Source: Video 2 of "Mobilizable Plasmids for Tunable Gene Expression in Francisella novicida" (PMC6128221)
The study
The authors build two anhydrotetracycline (ATc)-inducible plasmids, pFNMB1 and pFNMB2, with different ribosomal binding sites, and test them in F. novicida alongside the older constitutive plasmid pKK289Km.

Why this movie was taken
It is the overview of mutants lacking iglF, iglI or iglC, genes of the type VI secretion system (T6SS), each given the missing gene back on a plasmid. All are U112 with IglA-sfGFP, which labels the T6SS sheath. Live bacteria on agarose pads, GFP channel in grey. Clips play one after another; the bottom label gives example number, deletion ("diglF" = ΔiglF), plasmid, and colony or ATc dose. Strains: ΔiglF or ΔiglI with pKK289Km or pFNMB1 (250 ng/ml ATc for pFNMB1); ΔiglC with pFNMB1 or pFNMB2 (500 ng/ml). Each clip lasts 5 min at 2 frames per minute; the printed clock spans 0 to 300 s, so it should restart with each clip. The scale bar length is not stated for this movie.

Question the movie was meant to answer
Where is IglA-sfGFP signal in each strain, does it change over 5 min, and do strains, colonies or plasmids differ?

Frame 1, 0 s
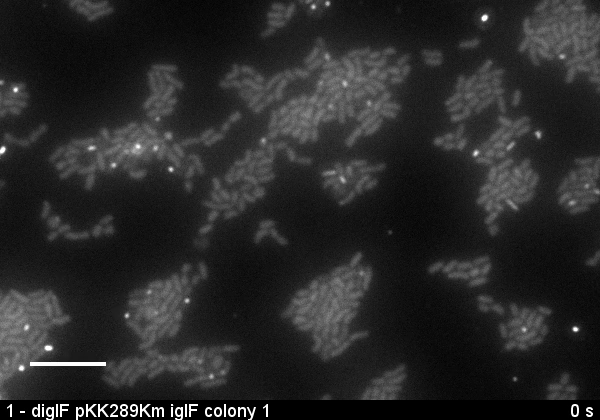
These are *Francisella novicida* microcolonies carrying a type VI secretion system, a contractile injection machine related to phage tails. IglA and IglB build a sheath around an inner tube of IglC. In earlier work on this species, the sheath assembled mostly at a cell pole and contracted to drive the tube outward, then ClpB took it apart so its subunits could be reused. The bacterium needs this machine to escape the host phagosome. IglF and IglI are also reported to be needed for its assembly. IglA-sfGFP therefore stays spread through the cytoplasm when no sheath forms and concentrates into a focus or short rod when one does. The experiment asks whether supplying a missing gene from a plasmid restores assembly.

In this first strain, ΔiglF with iglF on constitutive pKK289Km, nearly all the bacteria hold IglA as an even cytoplasmic pool, so subunits are plentiful but mostly unassembled. A minority show compact bright foci or short bright rods, which are candidate sheaths and suggest that complementation works in only some cells. One frame cannot separate these from inert aggregates. A few whole cells are brighter, and some intense spots lie at or beyond colony edges, so these are probably dead cells, aggregates or debris. Turnover over the next 5 min would identify working machines.

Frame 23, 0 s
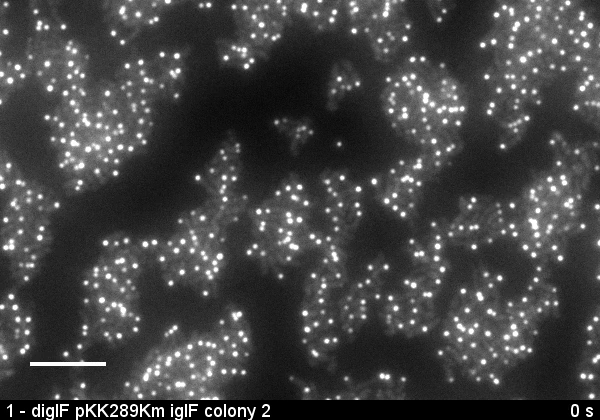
Colony 1 of the ΔiglF strain does build working machines: over 210 s, IglA rods and foci appear in cells that had only a diffuse pool, while others vanish. One new rod at a small microcolony's edge later became a compact spot, as expected if a sheath contracted. So the first frame's snapshot understated how many cells can assemble; the brightest spots outside colonies persist, fitting debris. A second field of colony 1 shows more rods, also turning over.

The current frame is a separate clone, colony 2, not a later state of those cells. Here many bacteria hold an intense, round IglA focus, with few if any rods. The same gene on the same plasmid has therefore given a different outcome. Probably IglA is collecting in aggregates or stalled, non-productive assemblies, perhaps because IglF level or the plasmid differs between clones, but contracted sheaths could also look round. Foci that stay put over 5 min would favour aggregates.

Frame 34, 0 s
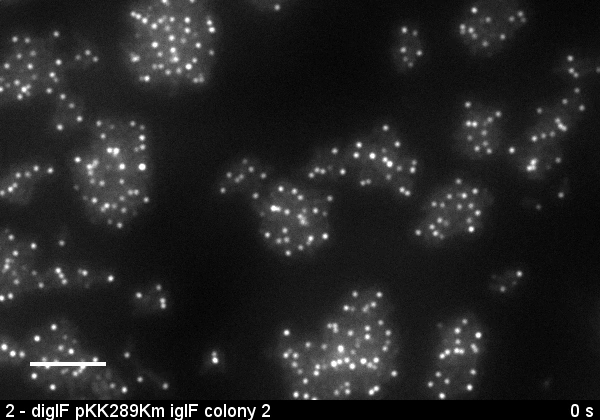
Colony 2's bacteria keep their IglA locked in stable clusters. Across 270 s the same round foci stay in the same cells with little change in brightness, and I see no rod extend, shorten into a spot or disappear, unlike colony 1. This weakens the idea that they are contracted sheaths, which ClpB would normally take apart within minutes, and favours aggregates or stalled assemblies. A block in ClpB recycling is still possible. Simple lack of IglF should leave IglA diffuse, so these cells probably have another fault, such as badly balanced IglF or a changed strain or plasmid. The remaining cytoplasmic IglA does not visibly feed new sheaths.

The current frame is a second field of colony 2, with smaller, sparser microcolonies. Its bacteria again carry compact foci and no clear rods, so the defect belongs to the clone rather than to one crowded area. Whether these foci are equally static remains to be seen.

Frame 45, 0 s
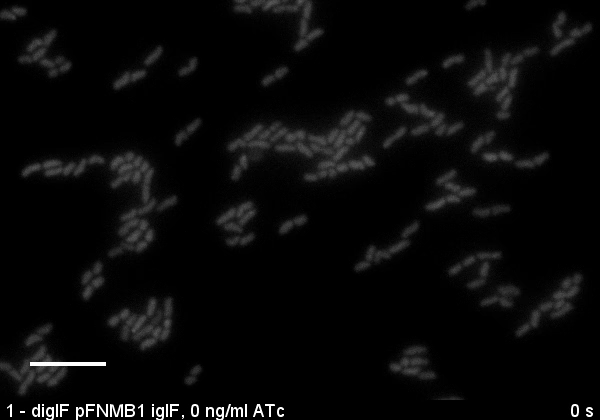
Colony 2's second field answers the open question: its bacteria hold the same round IglA foci in the same places for 270 s, with no rod forming or focus dispersing. The stalled state is therefore a property of the whole clone, and aggregates or dead-end assemblies remain likelier than cycling sheaths.

The current frame shows a different strain, ΔiglF carrying iglF on pFNMB1 without ATc. On this plasmid the repressor TetR should sit on the promoter until ATc releases it, so these bacteria should make little IglF. Their IglA fills the short rod-shaped cells evenly, with no clear foci or sheaths. Subunits are present but rarely start a sheath, which fits earlier work suggesting that IglF is needed for efficient initiation: without it, about one cell in 400 assembled a sheath in 5 min (PMC5481754). A single frame could miss such rare events. This strengthens the earlier inference that IglF loss alone leaves IglA diffuse, so colony 2 has some additional fault. The dimmer signal cannot be read as less IglA if display scaling differs between clips.

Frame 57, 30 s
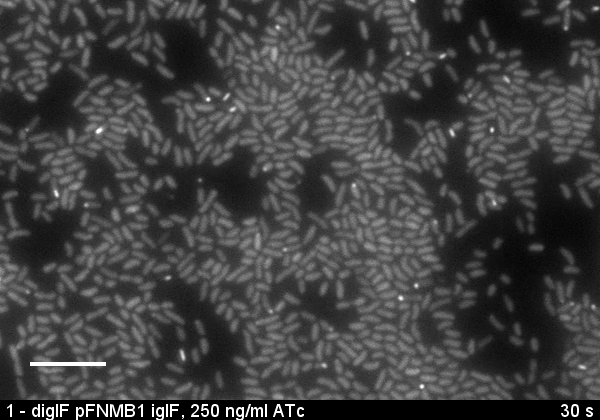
Without ATc, the ΔiglF bacteria keep IglA dispersed throughout the 300 s clip, with no persistent foci and no clear rods. One cell shows a faint spot at one end from about 30 to 120 s that is gone by 180 s. It could be a rare short-lived sheath, and promoter leak is not needed to explain it: ΔiglF without any plasmid assembled about one sheath per 400 cells in 5 min (PMC5481754), and this field holds a few hundred cells. TetR repression therefore looks tight enough to keep assembly essentially off.

The current frame shows a different, much denser population of the same strain with 250 ng/ml ATc, which should pull TetR off the promoter and let the cells make IglF. Most bacteria still hold IglA diffusely, but a scattered few percent now carry a bright focus or short rod, some lying near a cell end. Restored IglF has probably let sheaths nucleate. The low fraction could reflect brief sheath lifetimes, uneven induction or limited IglF. The pattern resembles colony 1 rather than colony 2, but only turnover over the coming minutes would show these are working machines.

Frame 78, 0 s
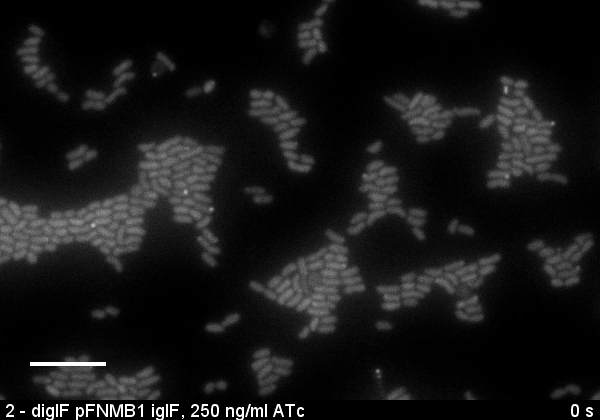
ATc-induced IglF lets ΔiglF cells build working sheaths, which answers the previous note's question. In one cell a short IglA rod at one end at 30 s lengthened steadily along most of the cell by 150 s, was shorter and brighter at 180 s, and was a compact spot near midcell by 240 s. By 300 s the same cell held only a diffuse pool. That is a full cycle: polymerisation over about two minutes, contraction between 150 and 180 s, then disassembly. Contraction itself could be far quicker than the 30 s between frames. Elsewhere foci vanished and others appeared in previously diffuse cells, so one frame undercounts the assembling cells.

The second uninduced example kept IglA dispersed for 300 s, with no clear foci or rods. Repression thus holds in two fields, and the earlier faint spot remains at most a rare exception.

The current frame is a second induced example, in separate microcolonies. Only a few cells carry a small focus or short rod, apparently fewer than in the first. Lower induction or chance timing could explain this; their turnover is not yet known.

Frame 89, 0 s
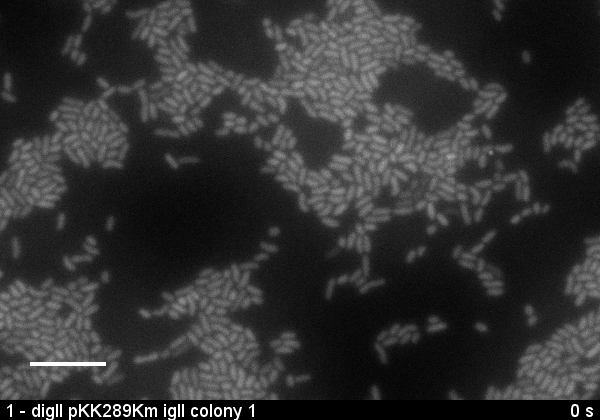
ATc-induced IglF drives the same sheath cycle in the second example, which settles its turnover. One previously diffuse cell held a bright short IglA rod at 60 s and a compact spot at 120 s. That spot had dimmed by 150 s and was gone by 210 s, as expected if a sheath contracted and ClpB, not imaged here, returned its subunits to the cytoplasm. Cells in other microcolonies gained foci by 60 s or later and mostly lost them by 210 to 270 s. Individual assemblies are therefore brief, and the sparse first frame partly reflected timing. One focus stayed put throughout, so a stalled assembly or aggregate can coexist with working machines.

The current frame is a new strain, ΔiglI with iglI on constitutive pKK289Km, colony 1. Nearly all its bacteria keep IglA diffuse, with at most one or two faint candidate foci. IglI may not be restoring assembly here, but brief sheaths could be missed in one frame.

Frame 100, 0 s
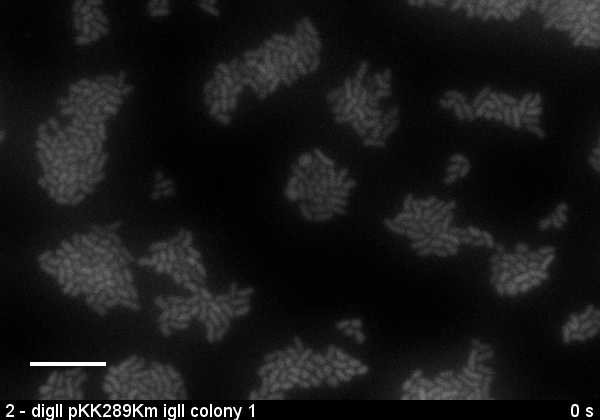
ΔiglI colony 1 does not visibly assemble sheaths: through 270 s its bacteria keep IglA spread through the cytoplasm, with no clear rod forming and no previously diffuse cell gaining a focus. The small bright spot beside the main microcolony's edge remains in place, so it is probably debris or a stalled cluster, not a cycling sheath. Brief events could fall between samples, but the induced ΔiglF cells held foci long enough to be caught at similar spacing, so assembly here must be rare or absent.

A second field of the same colony now shows separate microcolonies, again with diffuse IglA and no convincing foci, though its own time course is still to come. This failure resembles uninduced ΔiglF more than the clustered ΔiglF colony 2: subunits stay dispersed without being trapped in aggregates. Probably this clone lacks enough functional IglI, through poor expression or a plasmid fault, but neither IglI level nor plasmid integrity is measured here.

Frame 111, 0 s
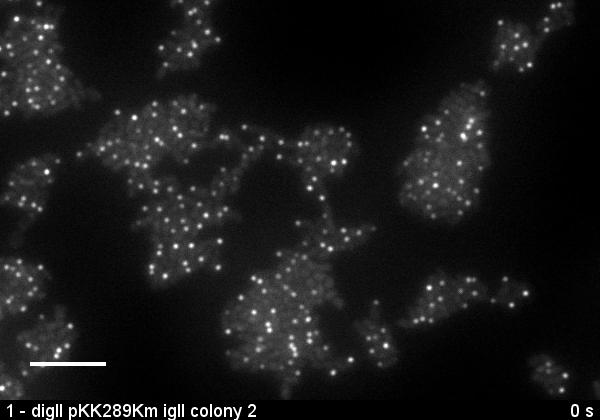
The ΔiglI colony 1 bacteria never assemble visible sheaths in their second field either: IglA stays evenly spread for 270 s, with no focus or rod appearing in any microcolony. Failed assembly is therefore consistent across this clone, not an accident of one field.

The current frame is a separate clone, colony 2, with the same iglI plasmid, and its bacteria behave very differently. Many hold a compact round IglA focus, often one per cell, over a weak cytoplasmic pool, with no clear rods. This closely resembles the static ΔiglF colony 2, so IglA is probably again in aggregates or stalled assemblies, although contracted sheaths remain possible until turnover is seen. The same pattern in two different mutants makes a fault specific to IglF or IglI less likely. A shared cause linked to pKK289Km is a better guess, such as unbalanced constitutive expression or a plasmid or strain change in some clones, but neither is measured here.

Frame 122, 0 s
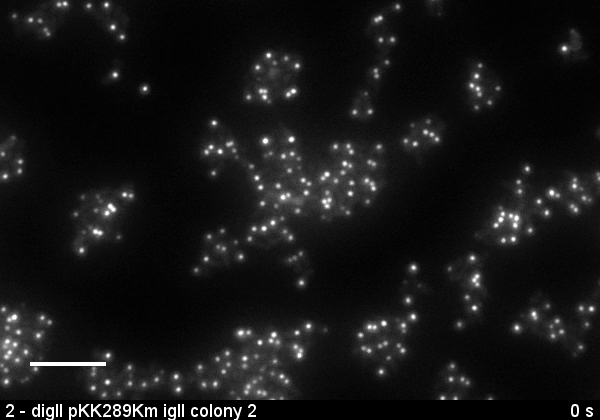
ΔiglI colony 2 keeps nearly all its IglA locked in stable clusters, as ΔiglF colony 2 did: over 300 s most round foci stay in the same cells at similar brightness, and no rod grows. The cells are less settled here, so some foci shift by about a cell width and a few faint ones fade in and out. At the field's edge one cell, almost diffuse at 0 s, builds up a round focus by 210 s without passing through a rod. Cycling sheaths would have turned over, so aggregates or dead-end assemblies are likelier, though contracted sheaths that ClpB fails to dismantle remain possible. Because a static cluster should pass to only one daughter at division, foci in so many cells suggest that new clusters form repeatedly during growth, probably by slow accumulation like this one.

A second field of this clone now shows the same compact foci, even in small groups and scattered cells, so crowding is not the cause. The cytoplasmic pool looks weaker beside the foci, perhaps because clusters hold more of the IglA, although display scaling could contribute. Their stability here is still untested.

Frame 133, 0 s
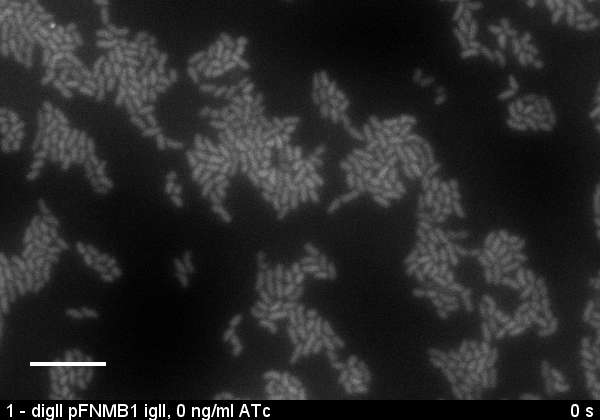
ΔiglI colony 2 keeps its IglA locked in clusters in this field too. From 0 to 270 s the round foci, both in crowded microcolonies and in isolated cells, hold their places and brightness, with no rod growing and no focus dispersing. As in ΔiglF colony 2, the stalled state belongs to the whole clone, and aggregates or dead-end assemblies remain likelier than cycling sheaths.

The current frame is a different strain, ΔiglI with iglI on pFNMB1 and no ATc, so TetR should be keeping IglI scarce. Its bacteria hold IglA evenly through the cytoplasm, with no rods and only one small bright spot in a dense microcolony, which could be debris, a cluster or a rare sheath. Loss of IglI alone therefore appears to leave subunits dispersed. This supports reading colony 1 on pKK289Km as lacking functional IglI, and colony 2 as having an additional fault. Whether rare, brief sheaths form without inducer awaits the time course.

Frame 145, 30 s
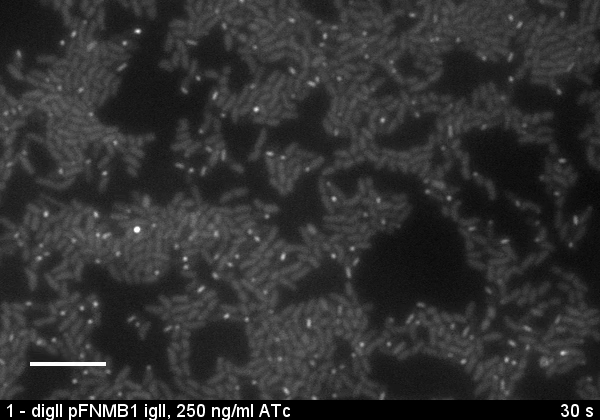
Without inducer, ΔiglI bacteria leave IglA dispersed for the full 300 s: no rod forms, and the lone small spot stays put in its microcolony, so it is more likely a stable cluster or debris than a cycling sheath. TetR repression again looks tight enough to keep visible assembly off.

The current frame shows a separate, denser population given 250 ng/ml ATc. Many of its cells, though still a minority, now concentrate IglA into compact foci or short rods, some near cell ends, while their neighbours keep a diffuse pool. Induced IglI has probably let sheaths nucleate, and the short rods separate this strain from the round-foci-only colony 2. The deletion itself is therefore probably repairable by iglI, so colony 1's failure on pKK289Km more likely reflects its plasmid, expression or clone. The one outsized, intense spot is probably an aggregate or debris. Some round foci could be contracted sheaths or stable clusters, so turnover must still be tested.

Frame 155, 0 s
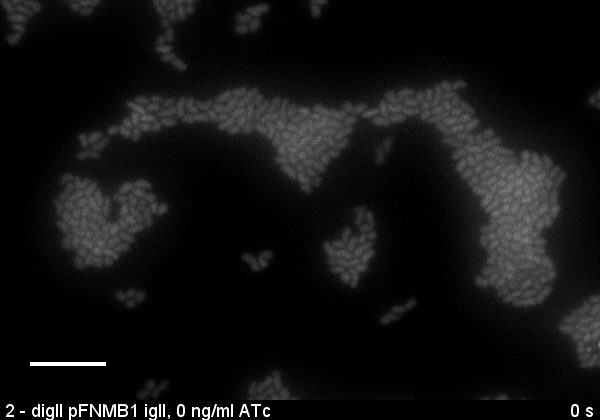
ATc-induced IglI lets the ΔiglI bacteria build working, short-lived sheaths, settling the turnover question. In one cell an IglA rod at 30 s was a bright compact spot by 90 s, had dimmed by 120 s and was gone by 180 s, consistent with contraction and then disassembly, probably by ClpB. A focus reappeared at the same cell end by 240 s and had grown into a short, bright structure by 270 to 300 s, so this cell probably started a second sheath at the same place. Two other cells did much the same: a rod became a spot, vanished by 180 s, and a focus at that site by 240 s was elongated by 270 s. A new sheath can thus follow disassembly within about a minute. Foci come and go across the population, while the outsized spot persists, fitting an aggregate or debris. iglI can therefore repair this deletion.

The current frame is a second uninduced example. Its bacteria keep IglA diffuse without rods, again consistent with tight TetR repression; one or two small spots in a microcolony at the field's edge need following over time.

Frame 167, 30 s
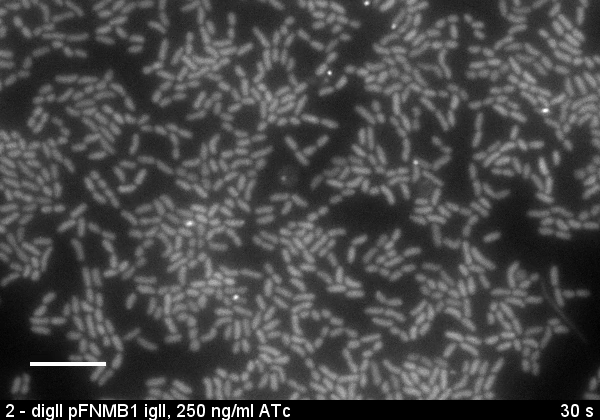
Without inducer, the ΔiglI bacteria again leave IglA dispersed for the full 300 s, with no rod forming and no previously diffuse cell gaining a clear focus. The faint spots in the microcolony at the field's edge remain in place, so they are more likely stable clusters or debris than cycling sheaths. TetR repression of iglI therefore holds in both fields.

The current frame shows a second population given 250 ng/ml ATc. Here only about one cell in a hundred concentrates IglA into a bright focus, far fewer than in the first induced example. One or two foci are slightly elongated, as a short or contracting sheath could be, but none is a clear long rod. The other cells keep an even pool, so IglA supply is probably not what limits assembly. Uneven induction, growth state or brief sheath lifetimes could explain the difference between examples. Whether these few foci turn over is not yet known.

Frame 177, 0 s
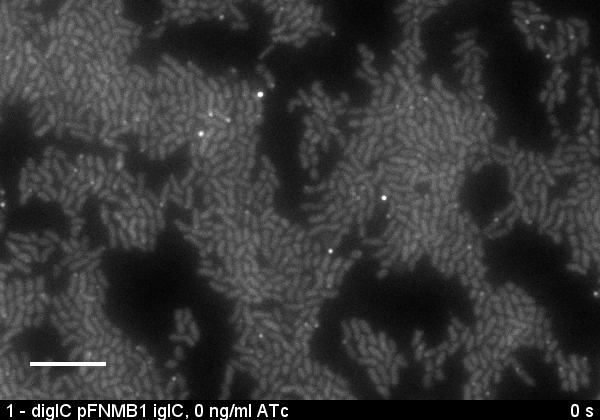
ATc-induced IglI gives this second ΔiglI population working sheaths too, answering the turnover question. Three cells that held IglA foci at 30 s had only a diffuse pool by 90 s, and a fourth cell's short rod was a spot by 90 s, faded from 120 s and was gone by 240 s. Meanwhile new sheaths started: in one cell IglA began as a faint spot near one end at 180 s, grew along the cell into a rod by 270 s, and was shorter and broader at 300 s, as expected of contraction. Assemblies are therefore mostly brief, so the sparse early frame undercounted active cells, though far fewer cells assemble here than in the first induced example. One focus persisted and may be a stable cluster.

The current frame is a new strain, ΔiglC with uninduced iglC on pFNMB1. IglC forms the inner tube, and in other T6SSs the sheath needs its tube as a template. Most IglA is indeed diffuse, but scattered cells carry faint puncta, more than in the uninduced ΔiglF or ΔiglI fields. These could be small aggregates, stalled nucleation sites or brief sheaths from leaky IglC expression. The few intense round spots are probably aggregates or debris; turnover should help distinguish these possibilities.

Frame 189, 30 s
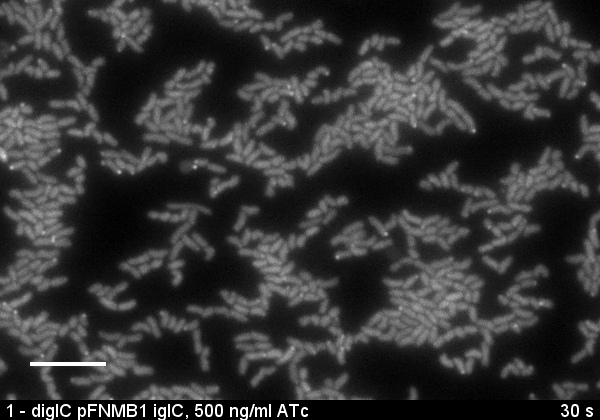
Without inducer, the ΔiglC bacteria build no visible sheaths: over 300 s no rod forms, and most of the faint IglA puncta stay in the same cells. This lack of turnover weakens the idea of sheaths from leaky IglC and favours small aggregates or stalled nucleation sites. It fits IglC's role as tube template, since subunits without a tube cannot polymerise productively. The few intense spots persist while jiggling slightly, as loosely held debris or aggregates would.

The current frame is a separate population given 500 ng/ml ATc. Most cells keep IglA diffuse, and a small minority carry compact foci, several at cell ends, with no unmistakable long rod. Polar foci could be young or contracted sheaths, but the uninduced puncta mean foci alone do not prove rescue; turnover must decide. If rescue is weak, IglC amount could be limiting, because each tube probably needs many copies. The brighter cytoplasm may only reflect display scaling.

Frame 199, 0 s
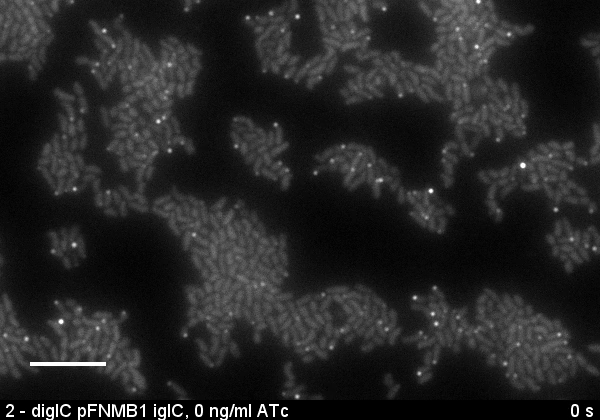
ATc-induced IglC restores little sheath assembly in these ΔiglC bacteria. Most IglA foci stay in the same cells through 270 s, like the uninduced puncta, and no clear rod forms. One focus at a cell end brightens between 30 and 90 s, dims by 180 s and is faint by 240 s, while another appears by 180 s in a previously diffuse cell and remains. The first could be a brief sheath assembling, contracting and being dismantled, but without a rod this is not proof. IglC dose is a plausible limit, since the tube needs many copies; pFNMB2, with its different ribosomal binding site, can test this.

The current frame is a second uninduced example, where many bacteria carry round IglA foci, more than in the first and also more than in the induced field. Foci alone therefore cannot indicate rescue here. They are probably clusters of IglA lacking a tube to build on, varying with the population, but their stability is untested.

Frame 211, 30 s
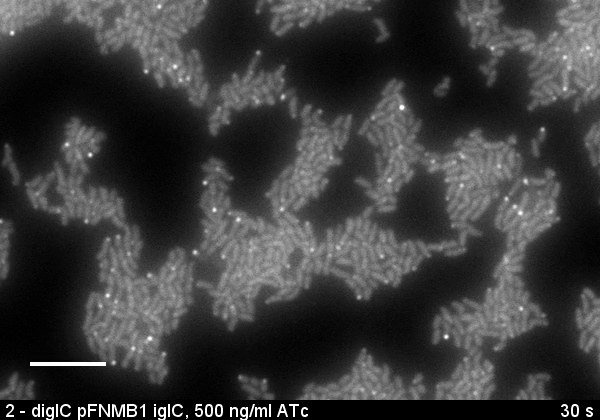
The ΔiglC bacteria without inducer hold their IglA in stable clusters here too. Nearly all the round foci stay in the same cells for 300 s, including the string of foci along one curved microcolony, and no rod forms. A few faint foci brighten and then persist, and one cell that was diffuse gains a focus by 180 s and keeps it, so a cluster can form and gain IglA without entering a sheath cycle. This supports the reading that, without IglC's tube as a template, subunits probably collect in dead-end clusters or at stalled nucleation sites.

The current frame is a second, separate population given 500 ng/ml ATc. Most of its bacteria keep a diffuse IglA pool and a minority carry compact foci, some near cell ends, no more common than in the uninduced field. At least one cell differs: its IglA was a short, bright, elongated structure at 0 s and is a compact spot now, as expected if a sheath contracted. Induced IglC from pFNMB1 may therefore support occasional sheaths among many stable clusters. Too little IglC remains a plausible reason for their rarity, and whether the spot is dismantled will test this.

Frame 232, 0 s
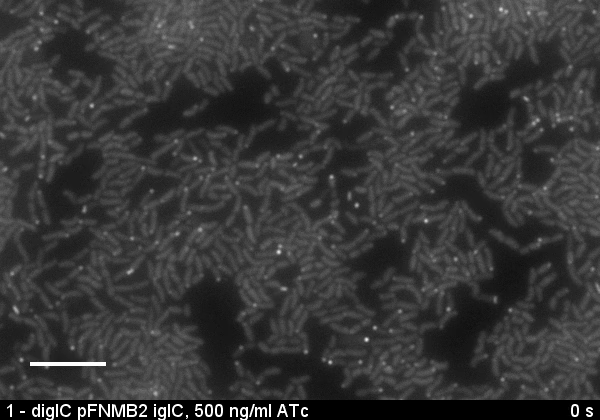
Without induced IglC from pFNMB2, the ΔiglC bacteria lock much of their IglA into clusters: a large share of cells hold one intense round focus, often near an end, and these stay put for 300 s with no rod forming. This fits IglA lacking a tube to build on. The clusters far outnumber those in uninduced pFNMB1 cells, perhaps through growth state or clone, since promoter leak would be expected to give some turnover. The second induced pFNMB1 population did assemble a few sheaths: in one cell a focus near one end lengthened by 60 s, was a bright compact spot from 90 to 180 s and had faded by 210 s, and the earlier contracted spot was faint by 90 s. Most other foci persisted, so rescue by pFNMB1 is real but rare.

The current, separate population carries pFNMB2 with 500 ng/ml ATc. Its foci are fewer and weaker relative to the cytoplasm, and several IglA structures are short and elongated, as growing or contracting sheaths could be. Induced IglC may be letting subunits polymerise instead of clustering, perhaps because pFNMB2's ribosomal binding site allows more translation, though IglC is not measured. Turnover must confirm this.

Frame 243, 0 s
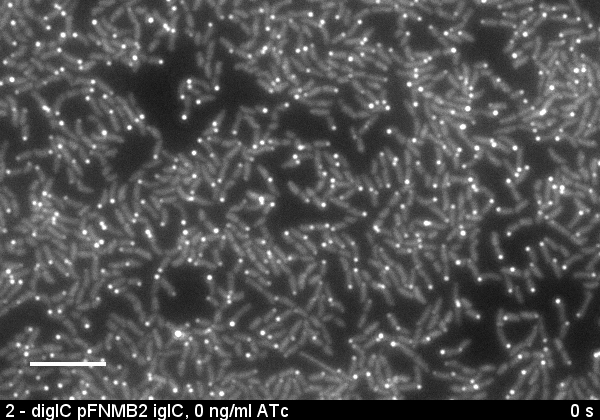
Induced IglC from pFNMB2 restores sheath cycling in the ΔiglC bacteria, which is the turnover evidence the last note needed. At the edge of one gap, a cell's elongated IglA structure at 0 s was a compact spot by 60 s and had largely vanished by 120 s, consistent with contraction followed by disassembly. Another cell's focus grew into a rod by 90 s, shortened and brightened by 120 s, was round by 210 s and then dimmed, and previously diffuse cells gained bright foci by 210 s. Many foci persisted, so rescue is partial. pFNMB1 gave only occasional sheaths at the same ATc dose, so IglC supply probably limits assembly.

The current frame is a second uninduced pFNMB2 population, where a large share of cells again carry an intense round IglA focus, often near an end, with no clear rods. Abundant clusters are therefore reproducible in this uninduced strain, making chance variation between fields less likely. Supplying IglC probably diverts subunits from clusters into sheaths; whether these foci are static is untested.

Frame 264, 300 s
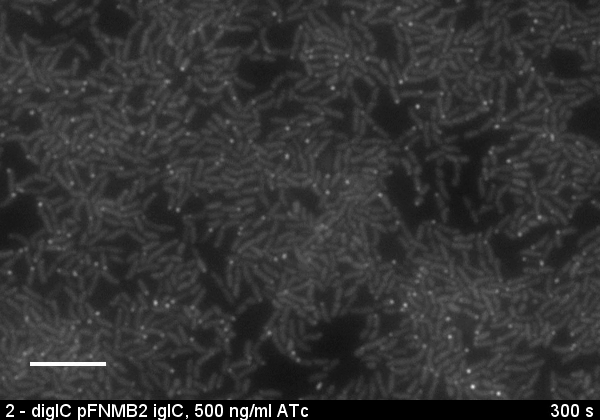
Induced IglC from pFNMB2 restores complete sheath cycles in this second ΔiglC population too. One cell, almost diffuse until 90 s, gained a focus near one end at 120 s that grew into a rod along much of the cell by 210 s and was shorter and brighter by 240 s. In a nearby cell a rod present from 0 to 60 s was shorter at 90 s, round at 120 s and gone by 180 s, as expected if a sheath contracted and was dismantled. Such gains argue against bleaching as the only cause, although 30 s sampling can only bracket contraction. Many foci persist.

The uninduced population kept its intense round foci in the same cells for 300 s with no rods, so those clusters are static, as in the first example. Across both pairs, then, IglC probably converts dead-end IglA clusters into cycling sheaths by supplying the tube they build on. pFNMB1 gave only occasional sheaths at this ATc dose, so higher IglC translation from pFNMB2 remains the likeliest explanation, though IglC was not measured here.

